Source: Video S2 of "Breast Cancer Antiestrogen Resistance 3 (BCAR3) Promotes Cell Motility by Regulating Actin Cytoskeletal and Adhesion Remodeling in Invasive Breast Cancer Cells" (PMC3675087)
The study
The authors use siRNA knockdown and overexpression in cultured human breast cancer cell lines, with live imaging, immunofluorescence and biochemistry, to ask what BCAR3 does in membrane protrusion, adhesion remodelling and contractility.

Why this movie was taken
It is the knockdown half of a pair; Video S1 shows cells given a control siRNA. BT549 cells, an invasive line that normally has high BCAR3, were transfected with a BCAR3-specific siRNA (siB3-1), plated on fibronectin (10 µg/ml) for 4 hours, then filmed live at 37°C. Single panel, greyscale phase contrast; there is no fluorescent marker, so contrast does not report any particular protein. The stated timing is one frame every 5 s for 12.5 min; the file has 168 frames, slightly more than this predicts, so exact time per frame is unsure. No clock or scale bar is visible in the first and last frames, and the scale is not stated.

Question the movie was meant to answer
How does the edge of a cell treated with BCAR3 siRNA behave over time, and what are the form, extent and duration of any extensions it makes?

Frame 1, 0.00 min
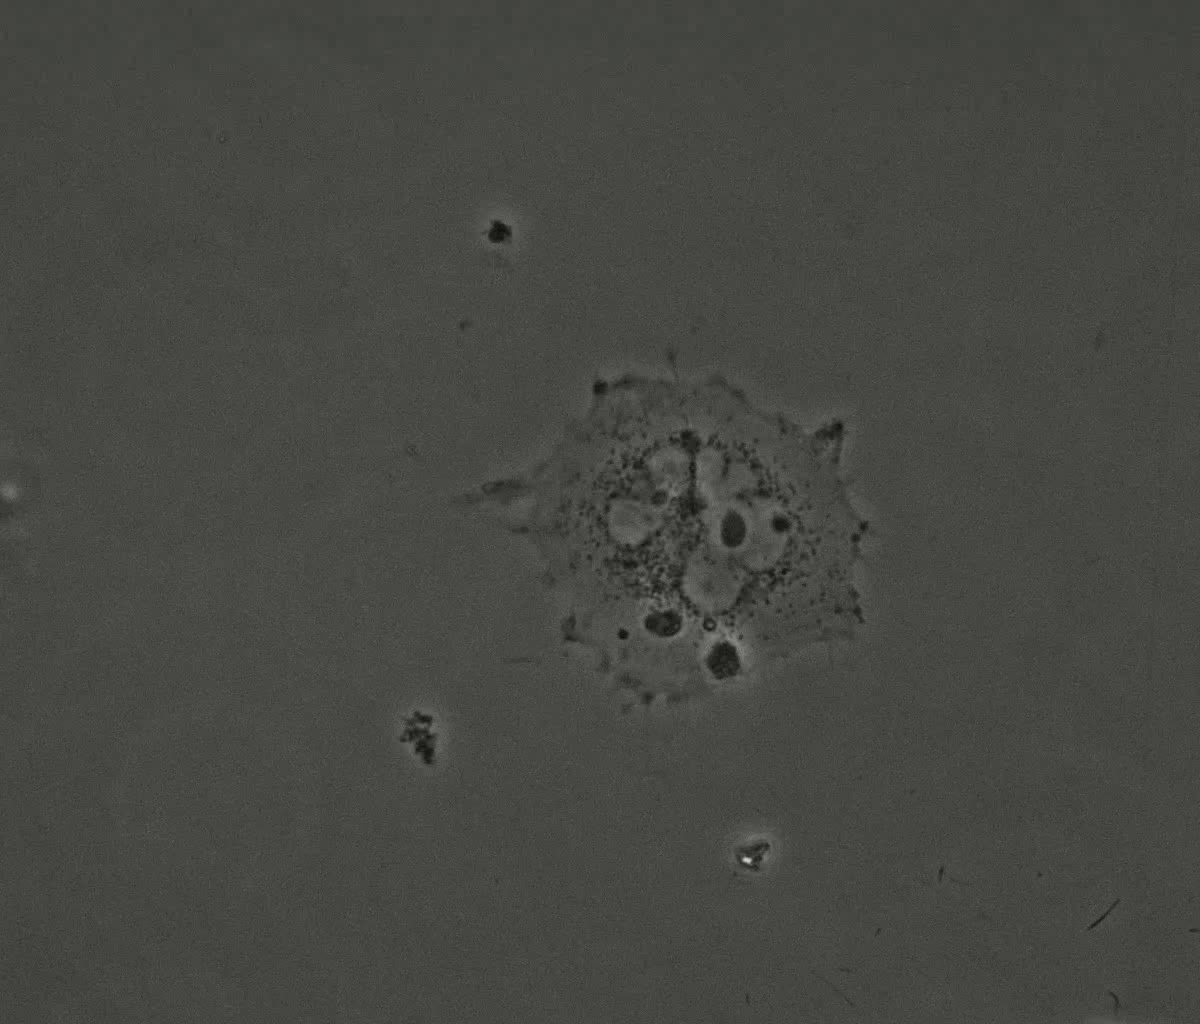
A single BT549 breast cancer cell has spread flat on fibronectin, gripping it through integrins. In such cells, Arp2/3-branched actin normally pushes a thin lamella outward. New adhesions under that lamella either turn over or mature under myosin pull, and the balance of push, grip and pull decides whether an extension lasts or collapses. BCAR3 binds the adhesion scaffold p130Cas, which in other work links integrins and Src to Rac activation. The siRNA should lower BCAR3, so the film asks how the edge behaves with less of this adaptor, although nothing here shows how complete the knockdown is.

The cell is well spread but has no single leading front. Thin, organelle-poor lamella surrounds a centre packed with granules, probably vesicles and other organelles, among several pale rounded compartments that could be nuclear lobes or large vacuoles. The margin bows inward between pointed corners, as expected where contractile actin pulls the edge between anchored adhesions, though adhesions cannot be seen directly in phase contrast. Phase-dark patches at several corners and along the edge suggest locally thickened or ruffled membrane, and one narrow, tapering process reaches out from one flank. Whether these extensions are growing, stable or retracting cannot be told from one frame.

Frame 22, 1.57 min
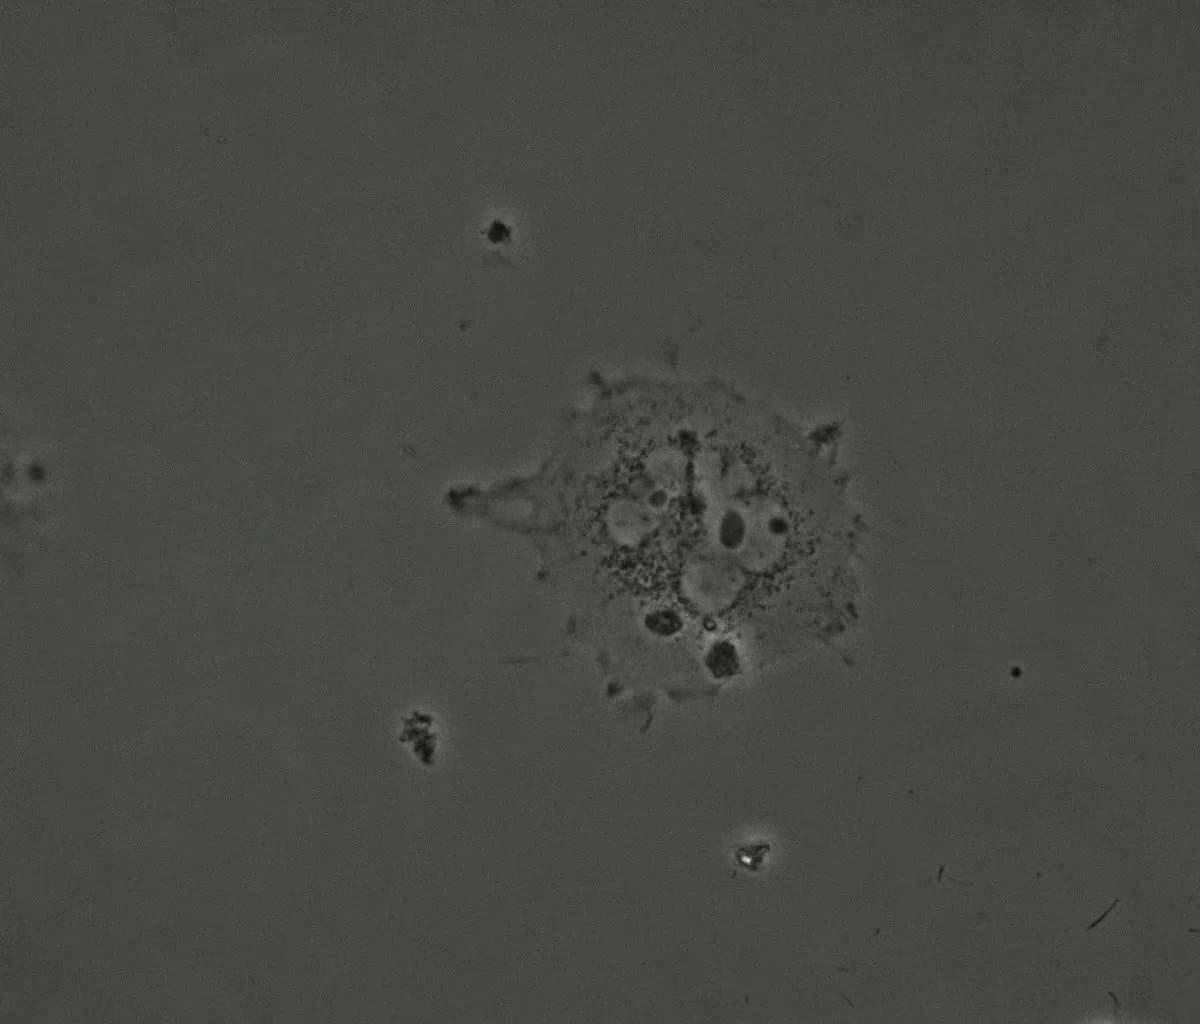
The cell is putting its protrusive effort into a few corners instead of advancing along a broad front. On the flank, the narrow process fills out toward its tip. At first only a faint point lay beyond the thickened part. Over about a minute the phase-dark material shifts outward until a compact dark tip sits at the end of a triangular web of thin cytoplasm. The tip itself gains little ground, so cytoplasm is probably filling in along an existing thin extension, with actin-driven ruffling thickening the tip. Passive bunching of membrane could look similar.

The lower margin pushes out a small lobe and, by the end, a hair-thin projection. Meanwhile the dark patches at the upper corner nearest the process and at the lower corner on the same side fade, consistent with ruffles flattening or collapsing. The rest of the outline and the granular centre hold their places, so the cell body is not migrating yet. Attributing this local activity to BCAR3 loss needs the control movie.

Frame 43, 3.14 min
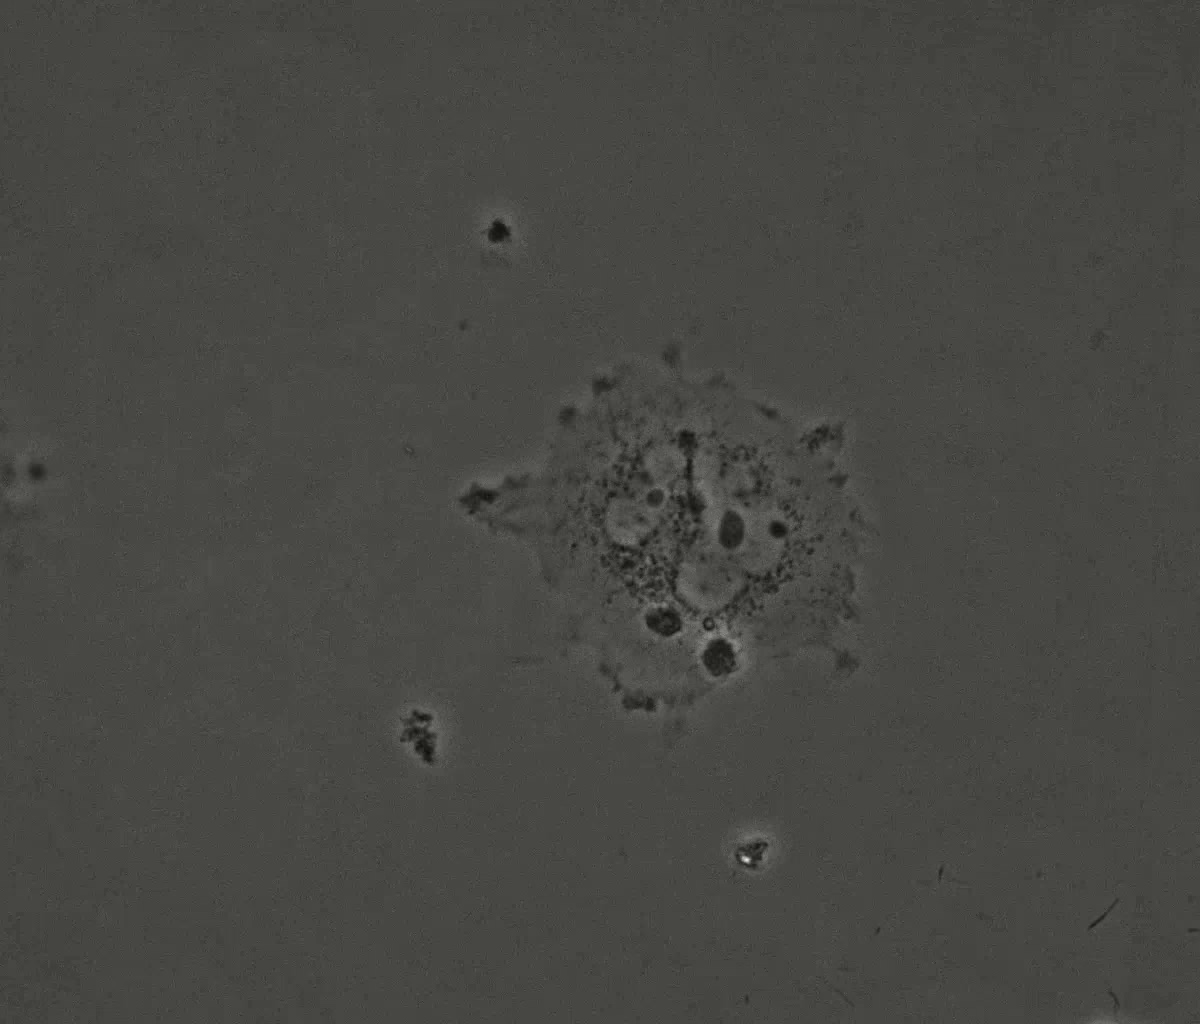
The cell keeps starting small extensions but does not hold them. On the lower margin, the lobe seen earlier first spreads as a thin, pale sheet, then darkens and becomes ragged. By the end it has collapsed into a dark band against the edge, all in about a minute and a half. This is what a lamella does when it fails to anchor: it probably lifts and folds back as a ruffle under retrograde actin flow and myosin pull. A new faint lobe is already appearing beside it.

The flank process also loses a little ground: its dark tip broadens and shifts back toward the cell, with thickening along one side. That favours ruffling over lasting filling of the process. Fresh dark patches appear on the margin above the process and at the lower corner on the opposite side.

The granular centre stays put, so these cycles produce no net movement. Poor adhesion or weak sustained Rac signalling could explain the brief lifetimes, but the film shows neither.

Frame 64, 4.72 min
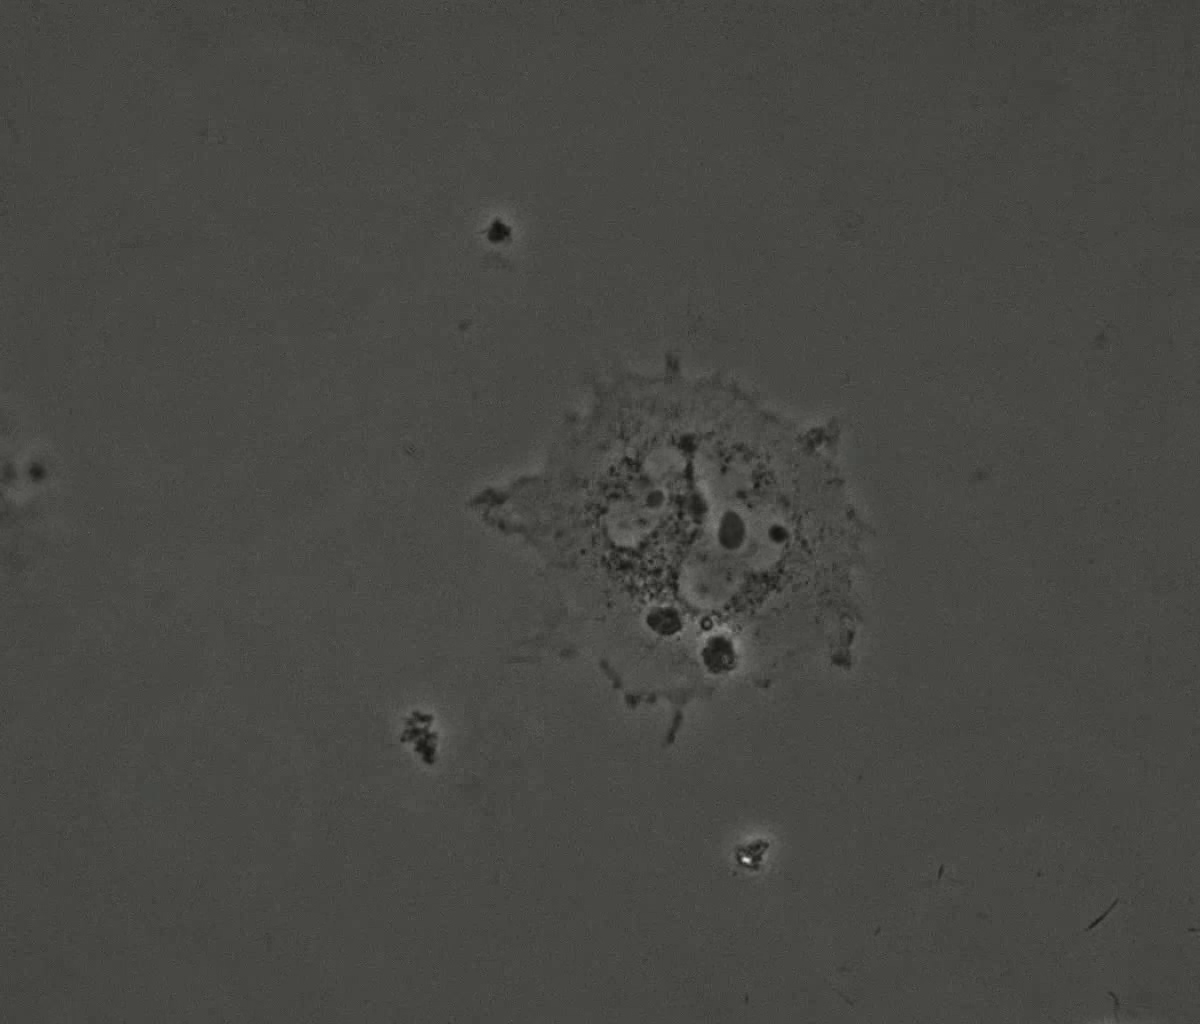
The cell is now resolving its small protrusions into narrow spikes while older ruffles dissolve. On the lower margin, the faint lobe beside the collapsed lamella does not widen into a sheet. Within about half a minute it condenses into a slim, phase-dark rod, which still stands out at the end. Bundled actin, as in a filopodium, could stiffen it, but a thin lobe folding on itself or a retraction fiber left by a withdrawing edge could look similar. The collapsed band next to it breaks into small beads, probably as the ruffle's actin disassembles and its membrane flattens.

The dark patches above the flank process also fade, leaving a thin, finely toothed edge, and the knob at the top margin narrows to a short spike. The flank process keeps slipping back slowly as its tip thins, so its hold or its actin push is probably weakening. Below it, where the dark lower corner has faded, a faint pale wedge starts pushing outward from about 4 min, so one part of the flank protrudes while its neighbour withdraws. The granular centre barely moves: retraction here is local and is not pulling the whole cell along.

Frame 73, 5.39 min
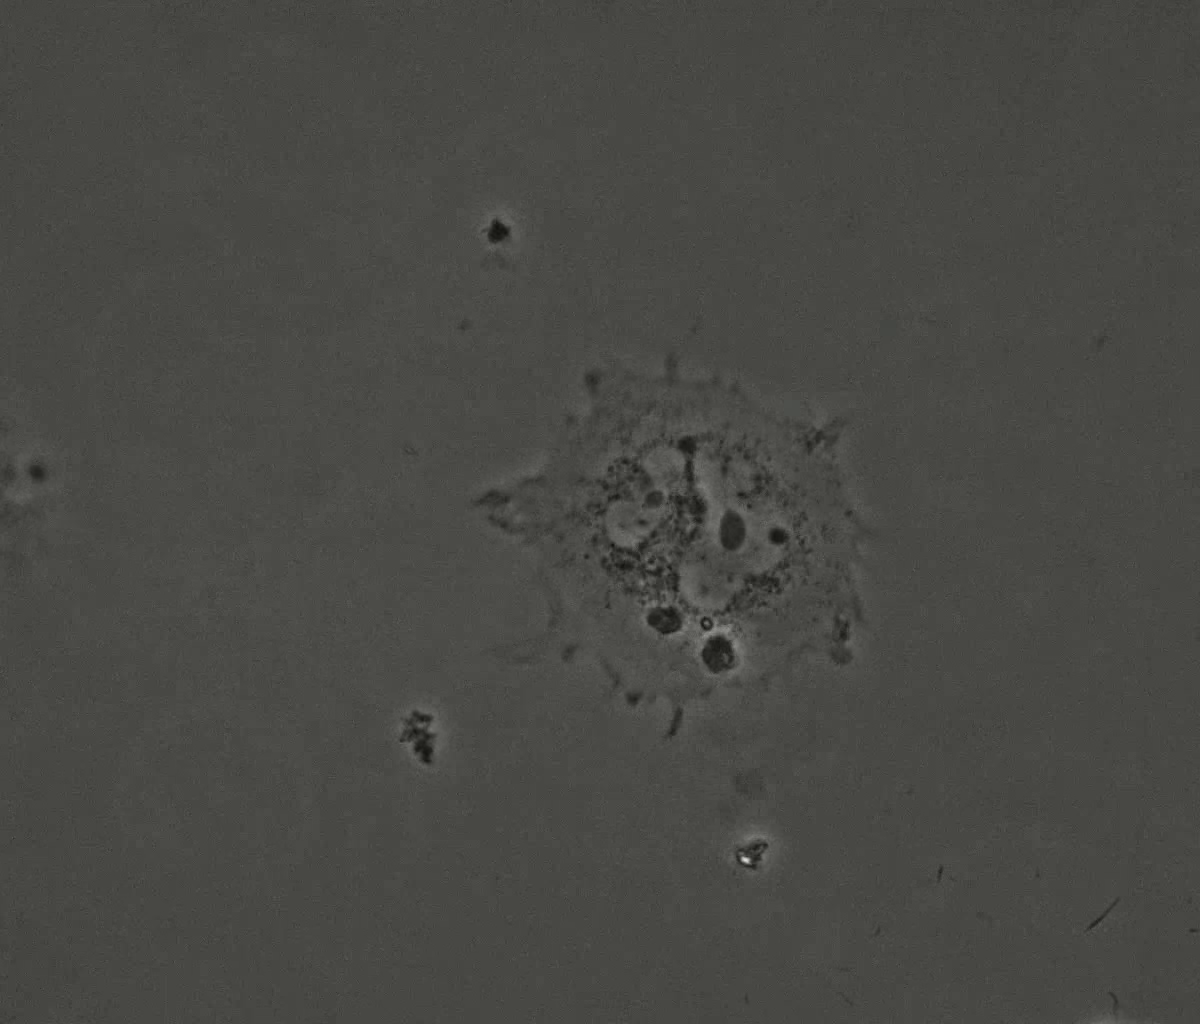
The cell is still shifting its edge activity from site to site without building a lasting lamella. Below the first flank process, the faint wedge quickly draws out into a second tapered process. By the end its tip stands about a quarter of the cell's width beyond the old corner, growth that probably needs actin polymerisation. The edge between the two processes now forms an inward arc, because the points on either side reach past it. A fine dark streak beside the new process has lain on the substrate, unmoving, since the first frame and is not part of it. The first process pales but its tip nearly holds its place, so its earlier slow slippage has largely paused.

On the lower margin, the last beads of the collapsed ruffle fade until little more than one dark spot remains, which supports local ruffle disassembly. The slim rod beside them persists and has outlived the sheet next to it, so it is probably braced by bundled actin or held at its tip, as a retraction fiber would be.

A compact knob forms at the upper corner on the flank-process side. At the lower corner on the opposite side, a dark lobe already present since about 3 min joins a second fold just above it, which favours ruffling over a bleb.

The granular centre stays put. The faint shadow beyond the rod drifts away separately, so it is floating material, not a protrusion.

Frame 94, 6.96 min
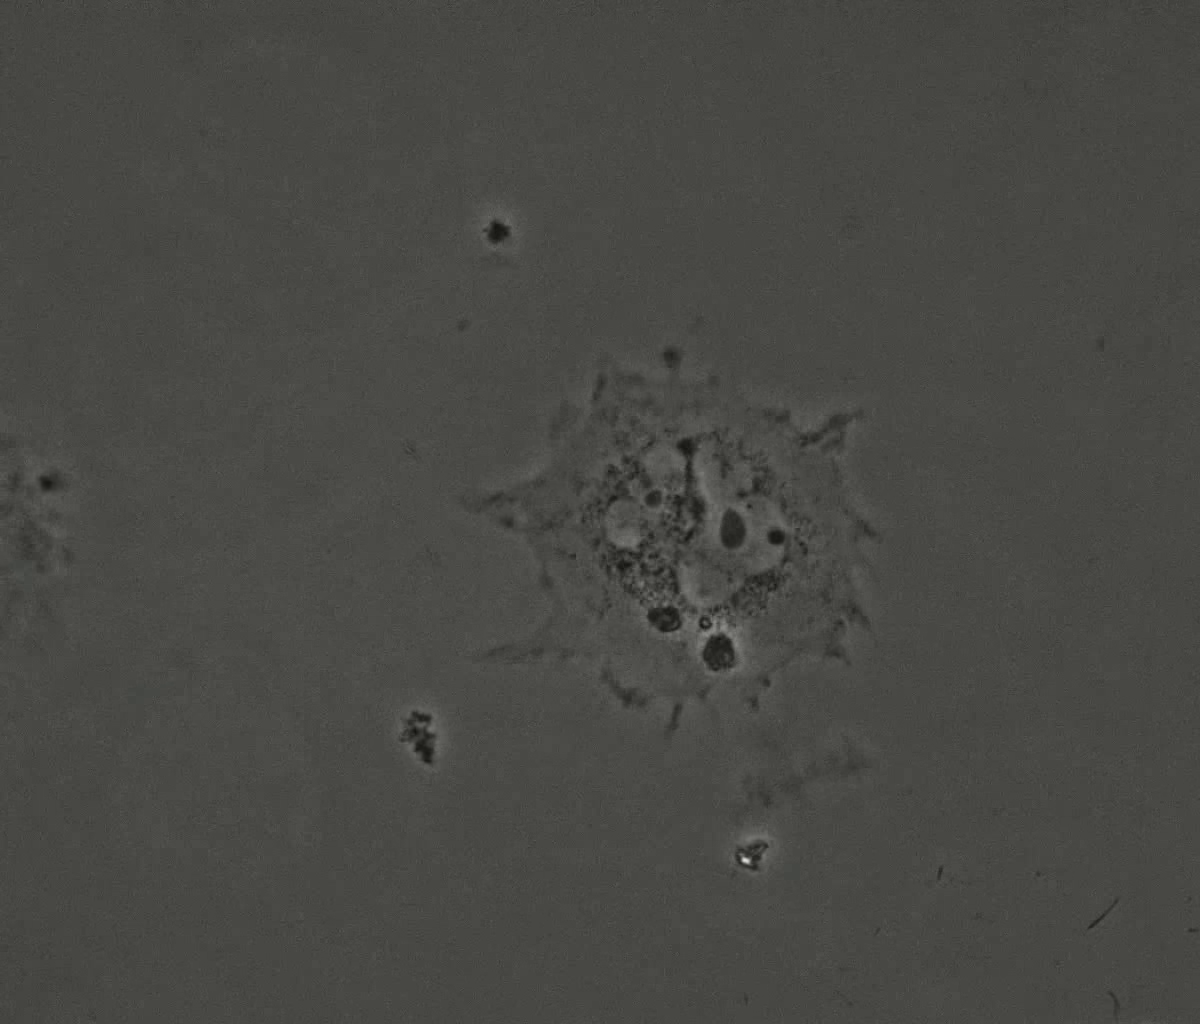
The cell is now sending out narrow extensions from many points of its margin at once, still without a broad lamella. The second process, below the first on the same flank, darkens along its length and its tip gains a little more ground. It lies against the fixed streak on the substrate, which makes part of it look sharper than it is. The first process sharpens and creeps outward again, recovering about half of what it lost, so its earlier slippage was not the start of full withdrawal.

At the far upper corner, a ragged thickening draws out into a spike, and smaller points appear down that side. The knob at the near upper corner slims into a streak, and the rounded lobe opposite becomes jagged. Bundled actin probably shapes these points, though membrane held at adhesions while the edge between them pulls in could look similar. Beside the persistent rod, a fresh ruffle thickens where the last one dissolved, so that site can restart protrusion.

The granular centre stays put. The detached shadow, now elongated, has stopped drifting, so it may be settled debris.

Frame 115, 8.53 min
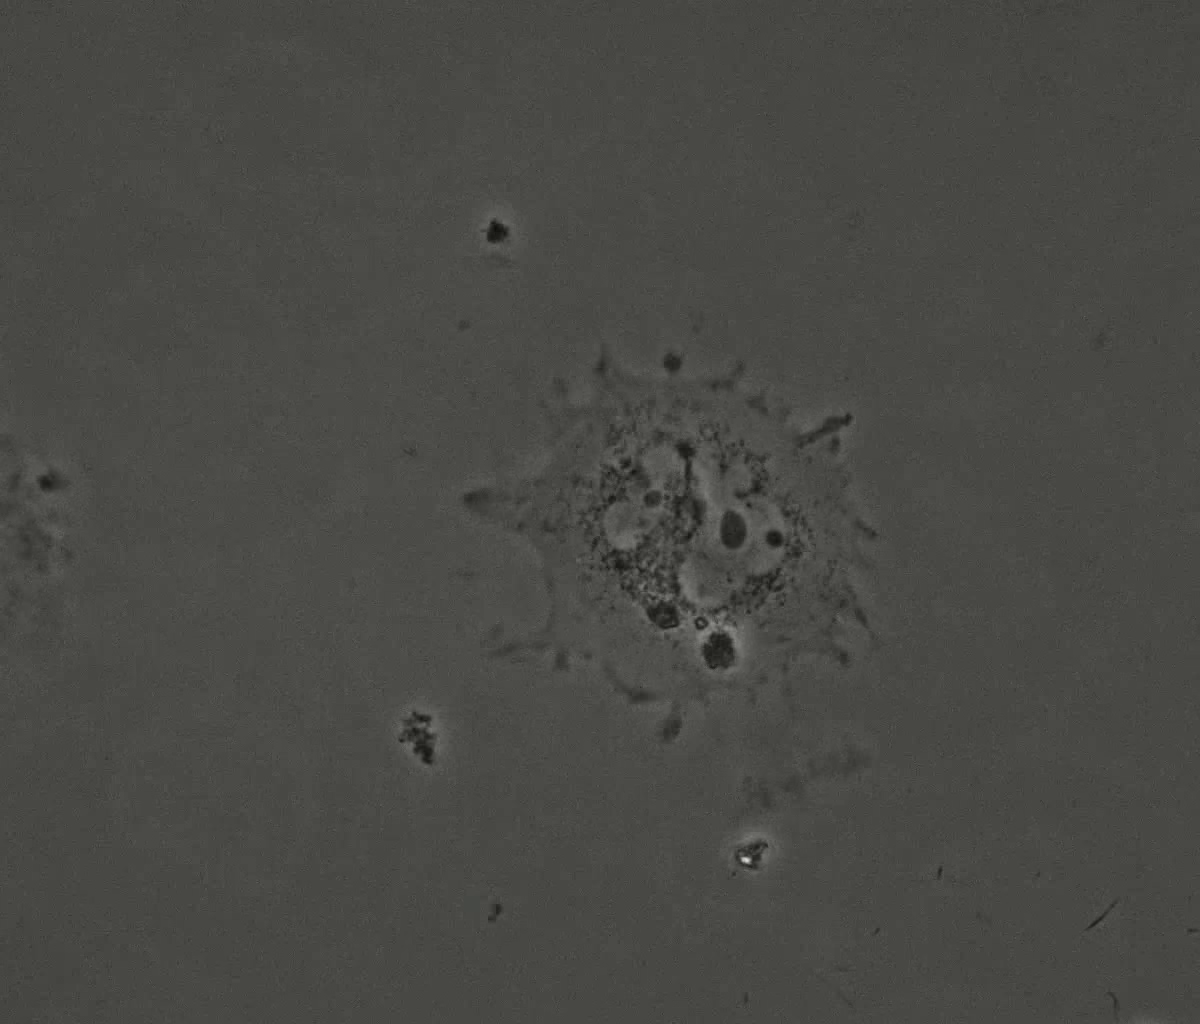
The cell is consolidating its narrow extensions while the margin between them stays scalloped. Between the two flank processes the edge keeps the inward arc it already had by 5.4 min and hardly moves, and similar arcs become clear between the points along the top. The arcs therefore mark margin that is held while the corners stand out ahead of it. Tensed cortical actin could keep such an edge smooth, but no marked inward pull is seen. The image softened gradually and sharpens again only at the end, so the crispness of the arcs is partly focus.

The extensions have different fates. The first flank process holds its reach as its tip thickens into a blunt end. The second looks broken into fainter pieces while the cell is out of focus, so neither fragmentation nor real shortening can be claimed. At the far upper corner, the forked spike condenses into one dark, straight rod and loses a little length, consistent with bundling or folding. The long-lived lower rod swells into a club and extends slightly, so it is not simply a passive retraction fiber. Beside it, the renewed ruffle thins to a band without spreading.

The granular centre stays put, so none of this yields net movement.

